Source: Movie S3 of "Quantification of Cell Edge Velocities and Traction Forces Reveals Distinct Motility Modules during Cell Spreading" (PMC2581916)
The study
The authors drop suspended, immortalized mouse embryonic fibroblasts onto fibronectin-coated cover glass, film them as they attach, and measure how the cell edge moves, using time-lapse imaging, image analysis and drugs that act on the cytoskeleton.

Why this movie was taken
To look at the cell edge early in contact with the glass by two methods at once. No drug treatment is stated for this cell. Left, bright field; centre, TIRF (total internal reflection fluorescence); right, merge, with bright field in red and TIRF in green. In the spreading assay cells are loaded with the fluorescent dye calcein red-orange; TIRF excites only dye within about 100 nm of the glass, so signal marks parts of the cell very close to the surface. 20× objective. The caption gives one frame every 2 s; the printed clock runs from 0 to 306 s, which does not fit exactly with 124 frames at that interval, so use the clock. Scale bar 5 µm according to the caption (the related figure gives 10 µm for its bar, so the scale is uncertain).

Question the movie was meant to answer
How does the cell edge move during early contact with the surface, and how does what is seen in bright field compare with TIRF?

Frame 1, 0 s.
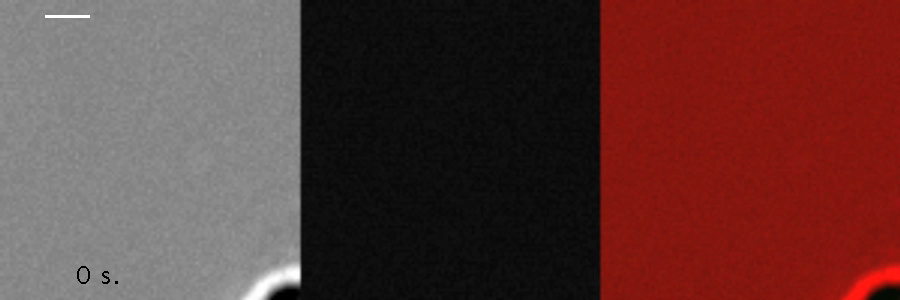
The system is a mouse embryonic fibroblast meeting fibronectin-coated glass. In suspension such a cell is rounded by cortical actomyosin tension and keeps spare membrane in folds and blebs. From other work, integrins that bind fibronectin signal through Src-family kinases and Rac to the Arp2/3 complex, and the branched actin that results pushes a thin lamellipodium outward over the glass, while myosin II and membrane tension resist. The edge can therefore advance steadily, stall, retract, or lift off the surface and fold back. The experiment probes which of these happens in the first minutes: bright field shows the whole cell outline through its refraction, whereas calcein in TIRF reports only cytoplasm within about 100 nm of the fibronectin. Any mismatch between the two would reveal membrane that extends above the glass without touching it.

At this moment the substrate is almost entirely unoccupied. One cell enters only at the corner of the field, with the smooth, strongly refracting curved margin of a thick, rounded body and no flat lamella ahead of it. No calcein signal rises above background, even beneath that margin, so the visible part of the cell is probably still held above the surface; any contact under its centre would lie outside the field.

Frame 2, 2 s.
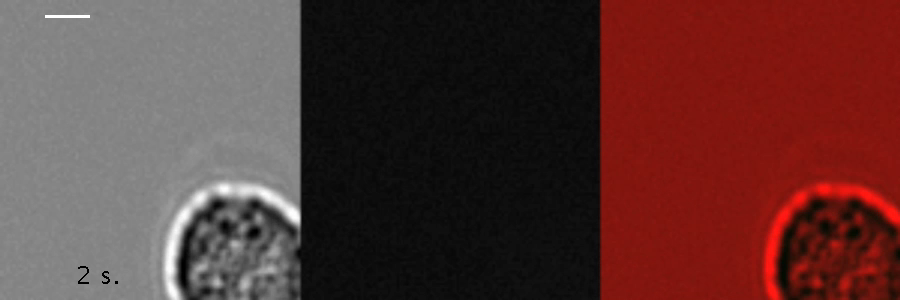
The fibroblast is being carried over the fibronectin as a whole, still unattached; it is not spreading. In 2 s its rounded margin shifts by about 10 µm or more (taking the bar as 5 µm), several micrometres per second. In spreading fibroblasts, actin polymerization typically advances the edge by only about 0.1 µm/s, so drift in the medium while settling is the likeliest cause. A stage adjustment could look the same, since the bare glass offers no landmark.

The body keeps a steep, rounded contour with no flat lamella around it, as expected if cortical tension still sets its shape. Granular cytoplasm, probably vesicles and other organelles, is now resolved, so the cell has probably come nearer the focal plane. Much more of the body lies in view, yet calcein in TIRF stays at background, which strengthens the earlier reading: the visible underside has not come within about 100 nm of the fibronectin, too far for extensive integrin binding.

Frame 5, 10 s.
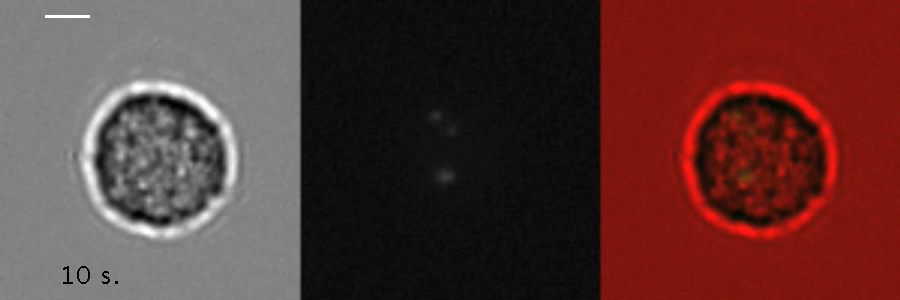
The fibroblast's underside now comes within reach of the fibronectin, at a few points only. The whole body drifts into view, then slows from about 3 µm/s to an average of roughly 0.5 µm/s after 6 s. Calcein stays at background through 6 s, but by 10 s three small, dim TIRF spots lie well inside the cell outline. The lowest parts of the membrane, probably folds, microvilli or small blebs, must therefore have carried cytoplasm into the evanescent field.

Slowing alongside first contact would fit early integrin tethering or friction with the glass, but fading flow or the end of a stage adjustment could also slow the cell, and proximity alone does not prove adhesion.

The body remains round, about 16 µm across with the 5 µm bar, and shows no flat lamella, so there is no sign of spreading yet. Its bright-field outline vastly overstates its contact area: most of the visible edge belongs to a body overhanging the glass.

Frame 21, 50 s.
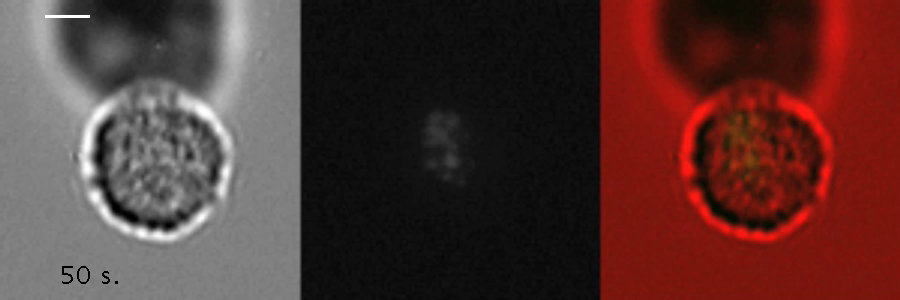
The fibroblast is now held in place and is building contact beneath its body, without spreading outward. TIRF spots present at 10 s keep their positions to about 36 s while the cell outline rocks by roughly a micrometre. That strengthens the case for tethering, probably through integrins on fibronectin, although calcein cannot show bonds.

Contact grows slowly at first, with one clear new spot by 22 s, then faster: several appear around the upper ones by 42 s, and by 50 s they form a mottled patch about 5 by 8 µm. It mostly fills in between the first spots, as if more membrane folds or microvilli were settling onto the glass. Passive sagging, adhesion zippering or early actin protrusion could each do this.

The bright-field margin stays round and about 16 µm wide; a small, bleb-like bulge at 16 s leaves a blunt corner that smooths out by 50 s. A second, out-of-focus cell then arrives overhead, without TIRF signal. Because contact had already increased by 42 s, its arrival is unlikely to have started that increase.

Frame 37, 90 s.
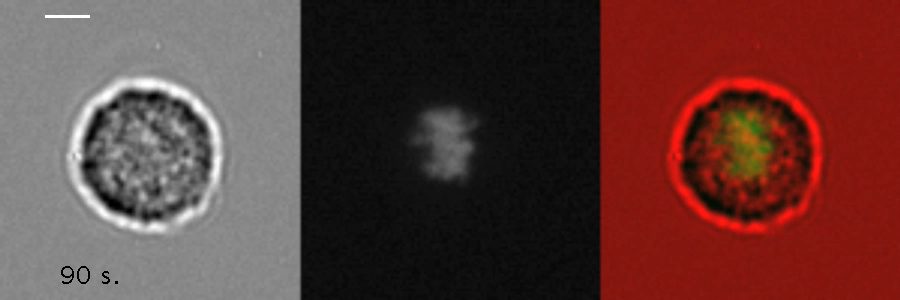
The fibroblast is consolidating its foothold: separate contacts merge into one continuous patch, while the cell above stays round. Calcein fills the gaps between the spots by about 70 s and keeps brightening, so more of the underside lies close to the fibronectin, probably as folds flatten and integrins engage. The patch also widens, from about 4 to 8 µm at its broadest, with little change in length. One flank gains a separate spot at 56 s that soon joins the patch, and the other puts out short lobes from about 76 s. Such a ragged, uneven front fits patchwise zippering, small blebs or actin-driven protrusions better than uniform sagging.

Meanwhile the body shifts by roughly a micrometre over a stationary patch, strengthening the case for anchorage. The passing cell is gone by 52 s, yet contact keeps growing. The bright-field outline remains about 17 µm wide, and the contact edge advances 2–5 µm inside it, so bright field misses this early growth entirely.

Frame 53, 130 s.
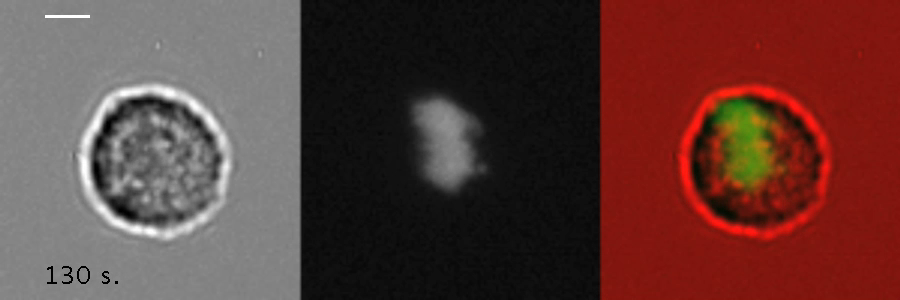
The fibroblast's contact now grows in sudden local bursts, and the foothold lengthens from about 9 to 11 µm. At one end a narrow lobe gains about 1.5 µm between 102 and 106 s, then stalls and broadens sideways. One flank leaps more than 1 µm between 96 and 100 s and again, at another spot, between 106 and 110 s; the far end does so between 116 and 120 s. Each burst runs at 0.3 µm/s or more and is followed by a pause. That stop-and-go pattern weakens passive sagging further. It is faster than the steady 0.1 µm/s typical of a lamellipodium, so small blebs pressed onto the glass, or sudden zippering of membrane already close to it, are at least as plausible as local actin protrusion. Calcein also brightens and evens out, so the underside lies closer to the fibronectin, while one short flank lobe from 90 s fades, so not every probing contact lasts.

Meanwhile the body drifts about 1 µm away from the broadened lobe, relative to fixed debris. Advance and drift together bring contact almost to the bright-field margin there by 130 s, where the outline blunts slightly, perhaps because adhesion now deforms the rounded cortex. Elsewhere the body still overhangs by several micrometres, and bright field shows no lamella.

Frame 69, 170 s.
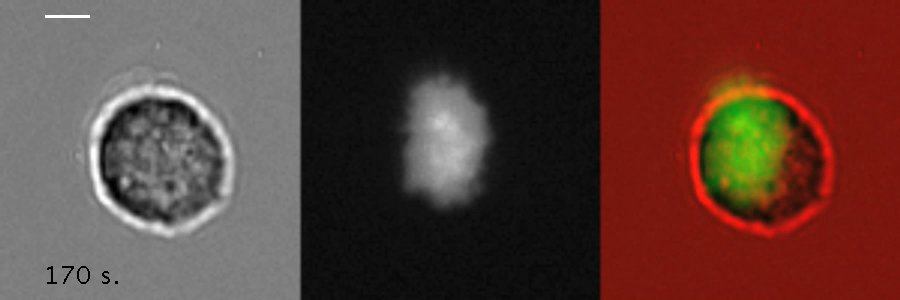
The fibroblast now shifts from settling to spreading: at one end it throws rounded lobes of membrane out past its body, and contact follows. A small dome-shaped lobe appears between 160 and 162 s and a broader one between 166 and 170 s, each 1–2 µm beyond the refracting margin. Calcein reaches nearly to the rim of the broader lobe by 170 s, but along one side of the first the TIRF edge lies up to 2 µm behind, so that membrane is still above the glass. The sudden appearance, the domed outlines and that gap suit blebs, which cytoplasmic pressure from the contractile cortex inflates (PMC3989058), better than a lamellipodium, although neither actin nor pressure is shown here.

Little changes until 136 s; then the foothold grows on nearly all sides, from about 11 to 16 µm long, nearly doubling in area. It does so in steps: short stretches of edge leap 0.8–1.8 µm within 2–4 s, hold, and the gaps between them fill in. At the opposite end a narrow tip advances nearly 2 µm between 152 and 156 s, stalls, then broadens. Calcein also brightens centrally, suggesting closer apposition.

The body shifts about 1 µm sideways and still overhangs one flank by about 4 µm, so spreading is uneven. Bright field barely registers most of this growth.

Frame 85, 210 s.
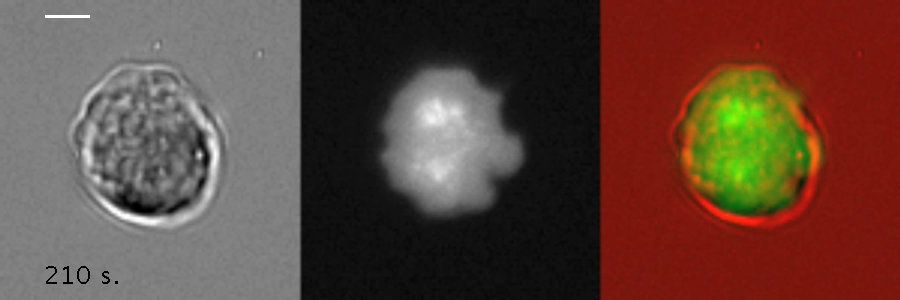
The fibroblast now commits to spreading, using two kinds of advance side by side; contact area grows about 1.6-fold, mostly sideways. At the end that spread first and along one flank, contact still leaps. Membrane that had stood about 2 µm ahead of the TIRF edge for several seconds is met by calcein in a single jump of 1.7–1.9 µm between 174 and 176 s, so the lobe apparently swelled above the glass and then settled. The flank beside it jumps about 1 µm within 2 s at 174 s and in further steps up to 202 s.

The overhanging flank behaves differently: from about 176 s it extends a rounded lobe at a steady 0.1 µm/s with almost no steps, reaching the bright-field margin by about 200–210 s, though notches beside it stay unfilled. That speed and steadiness suit Arp2/3-driven protrusion.

In bright field a scalloped fringe expands from 180 s, its outer membrane about 1 µm ahead of calcein on one side. Granular cytoplasm enters it from about 190 s, the refracting halo there thins, and the body shifts 1–1.5 µm that way. Rounded, cytoplasm-filled lobes support pressure-driven blebs on this side. None visibly retracts, so adhesion or a rebuilt cortex probably holds them. Bright field now reveals spreading too.

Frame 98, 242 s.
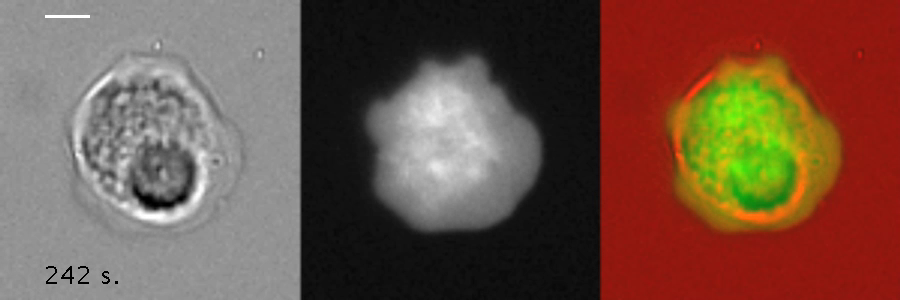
The fibroblast has now switched to smooth spreading: the stepwise leaps of the edge have stopped, and contact area grows about 1.4-fold, to roughly 20 by 20 µm. No stretch of edge advances faster than 0.2 µm/s in this interval; most fronts glide at 0.05–0.09 µm/s with no visible retraction. The notches beside the overhanging flank's lobe fill progressively, and by 242 s these fronts have fused into a broad, smooth edge. In other fibroblast-like cells, spreading likewise passes from a blebbing, basal phase (P0) to fast radial spreading by lamellipodia (P1) (PMC6310885). Spreading remains uneven: along part of the end that sent out lobes first, the edge gains only about 0.4 µm, and a thick, refracting margin persists there.

The broad edge is thin, weakly refracting and mostly free of granules, which favours Arp2/3-driven lamellipodia over blebs here, although actin is not labelled. Its bright-field limit now nearly coincides with calcein's TIRF edge, so the overhang there has become close contact and the two methods largely agree.

The body flattens as its halo shifts inward. A dark, round structure about 7 µm wide emerges from about 224 s, probably the nucleus or a remaining dome of thick cytoplasm; calcein lies beneath it too.

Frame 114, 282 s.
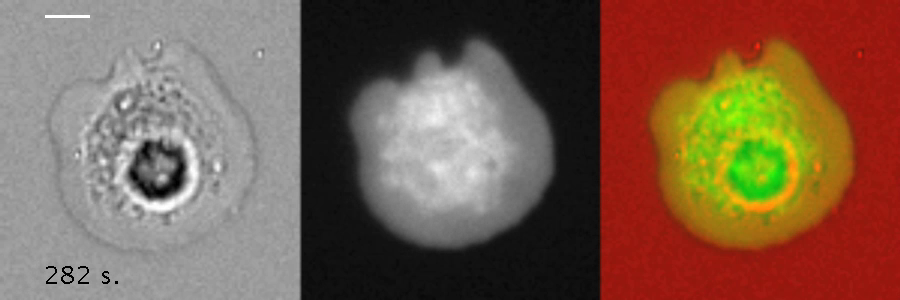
The fibroblast now converts its rounded body into a nearly complete, thin skirt of lamella. Contact grows roughly 1.3- to 1.4-fold, to about 23 µm across, with fronts advancing steadily at about 0.03–0.05 µm/s and no visible retraction. Two flank notches largely fill, but the end nearest the fixed debris stays indented while lobes on either side grow about 2 µm; local obstruction or weak adhesion could explain this.

The wide, granule-free margin favours continuous actin-driven lamellipodia over blebs. Calcein is evenly dimmer there than centrally, probably because little cytoplasm fits in so thin a sheet, or because dense actin excludes dye, rather than because contact is poor. Central bright patches largely keep their positions, suggesting a stable underside.

The refracting body margin fades between 242 and 270 s, leaving a compact dark structure ringed by a halo, probably the nucleus under remaining thick cytoplasm. Bright field and TIRF now trace almost the same edge, so little overhang remains.

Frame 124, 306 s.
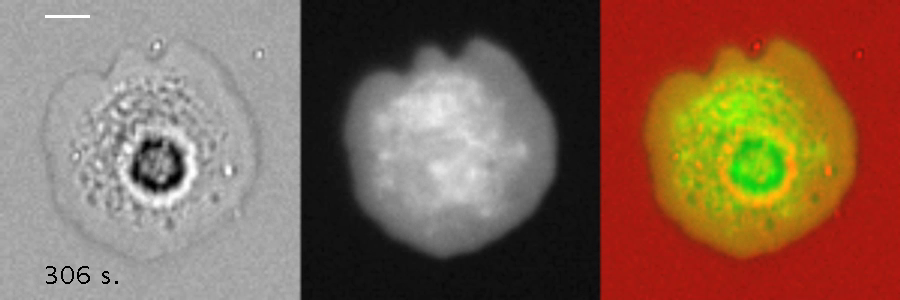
The fibroblast keeps extending its lamella, but more slowly: contact area grows only about 10%, to roughly 24–25 µm across, and the edge's mean speed falls from about 0.04 to 0.026 µm/s. The front opposite the notched end and the shoulders of the lobes at that end gain nearly 1 µm; one flank gains about 0.3 µm, the other 0.5–0.9 µm, and the tip of the lobe beside the debris barely moves. The advance is still continuous and no edge shows a lasting retraction; only the wall of the debris notch slips back about half a micrometre by 294 s and then recovers. Slowing would fit spare membrane being used up and tension rising, but neither is measured.

Both notches at the lagging end persist. Their floors creep forward by 0.7–0.8 µm, about as fast as the lobes beside them, so neither becomes much shallower. Debris lies in only one, so obstruction cannot readily explain both.

The compact dark structure shrinks slightly, by about a tenth in area, and granules spread around it, suggesting that thick cytoplasm is still draining into the spreading cell. Central calcein patches largely stay in place, so the underside appears stable.

Bright field and TIRF still trace nearly the same edge: the early overhang of several micrometres has become close contact, although calcein reports proximity, not adhesion.

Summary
A suspended fibroblast is rounded by cortical tension. From other work, integrin binding to fibronectin triggers Rac- and Arp2/3-driven actin protrusion that flattens the cell, drawing on folded spare membrane. Here the cell drifted in without contact (0–6 s), then touched the glass at a few points by 10 s. These contacts held their positions while the body rocked above them, probably because integrins tethered them. Contacts multiplied into a mottled patch by 50 s and merged by about 70–90 s beneath a round body about 16–17 µm wide. From about 96 to 202 s contact grew largely in sudden local leaps. Domed, bleb-like lobes popped out past the body from about 162 s, and granular cytoplasm entered them from about 190 s. One flank began a smooth advance at about 176 s, and after 202 s the large leaps stopped. By 242 s a thin, granule-free, probably actin-driven lamella dominated. It grew to about 24–25 µm across by 306 s, slowing at the end, while thick cytoplasm drained from the centre. Lengths and speeds assume the 5 µm bar; they double if it is 10 µm.

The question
The movie answers this clearly for this one cell, but only partly for mechanism. The edge moves in two ways. First, short stretches leap 0.8–1.8 µm within one frame interval (2–4 s, mostly at least 0.3–0.8 µm/s), hold, and the gaps fill in; one short lobe faded by 130 s. Then, from about 205 s, the whole edge advances smoothly at a mean of about 0.05 µm/s, falling to 0.026 µm/s by the end, without lasting retraction. A sister movie of the same assay (Movie S1) shows a similar abrupt change from patchy leaps to smooth advance. In other cells a blebbing, basal phase also precedes fast radial spreading (PMC6310885). Bright field misses the early contact growth: at 50 and 130 s it shows a round outline while TIRF shows a much smaller, growing foothold. TIRF in turn misses membrane held above the glass, which stands 1–2 µm ahead of the contact edge in places between about 162 and 200 s. From 242 to 306 s the two nearly coincide. Actin, integrins and forces are not visible, and calcein reports proximity, not adhesion.

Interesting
First, membrane stood about 2 µm ahead of the contact edge at 170–174 s, and contact then jumped out beneath it within one frame; a smoothly advancing thin sheet took over later. The cell may switch from pressure-driven blebs to Arp2/3-driven lamellipodia. Because one flank glided from 176 s while the other still leapt, the switch seems local at first. Confidence is high for the change in edge motion, moderate for its cause; test with membrane and actin labels in TIRF, plus Arp2/3 or myosin II inhibition.

Second, about two and a half minutes separated first contact from spreading beyond the body. Contact may have to reach a threshold of integrin signalling, or the cortex may have to soften first. Confidence is high for the delay, low for its cause; vary fibronectin density, activate integrins with manganese, and image a Rac reporter.

Third, two notches remain at 306 s in the end that sent out the first lobes, and their floors creep forward about as fast as the lobes beside them. Visible debris sits in only one, so obstruction probably cannot explain both. Patchy fibronectin, gaps between neighbouring protrusions, or a stiffer cortex left by the early lobes could hold the edge back. Confidence is low to moderate, from one cell; label fibronectin, place beads deliberately, and image adhesions and actin at the notches.

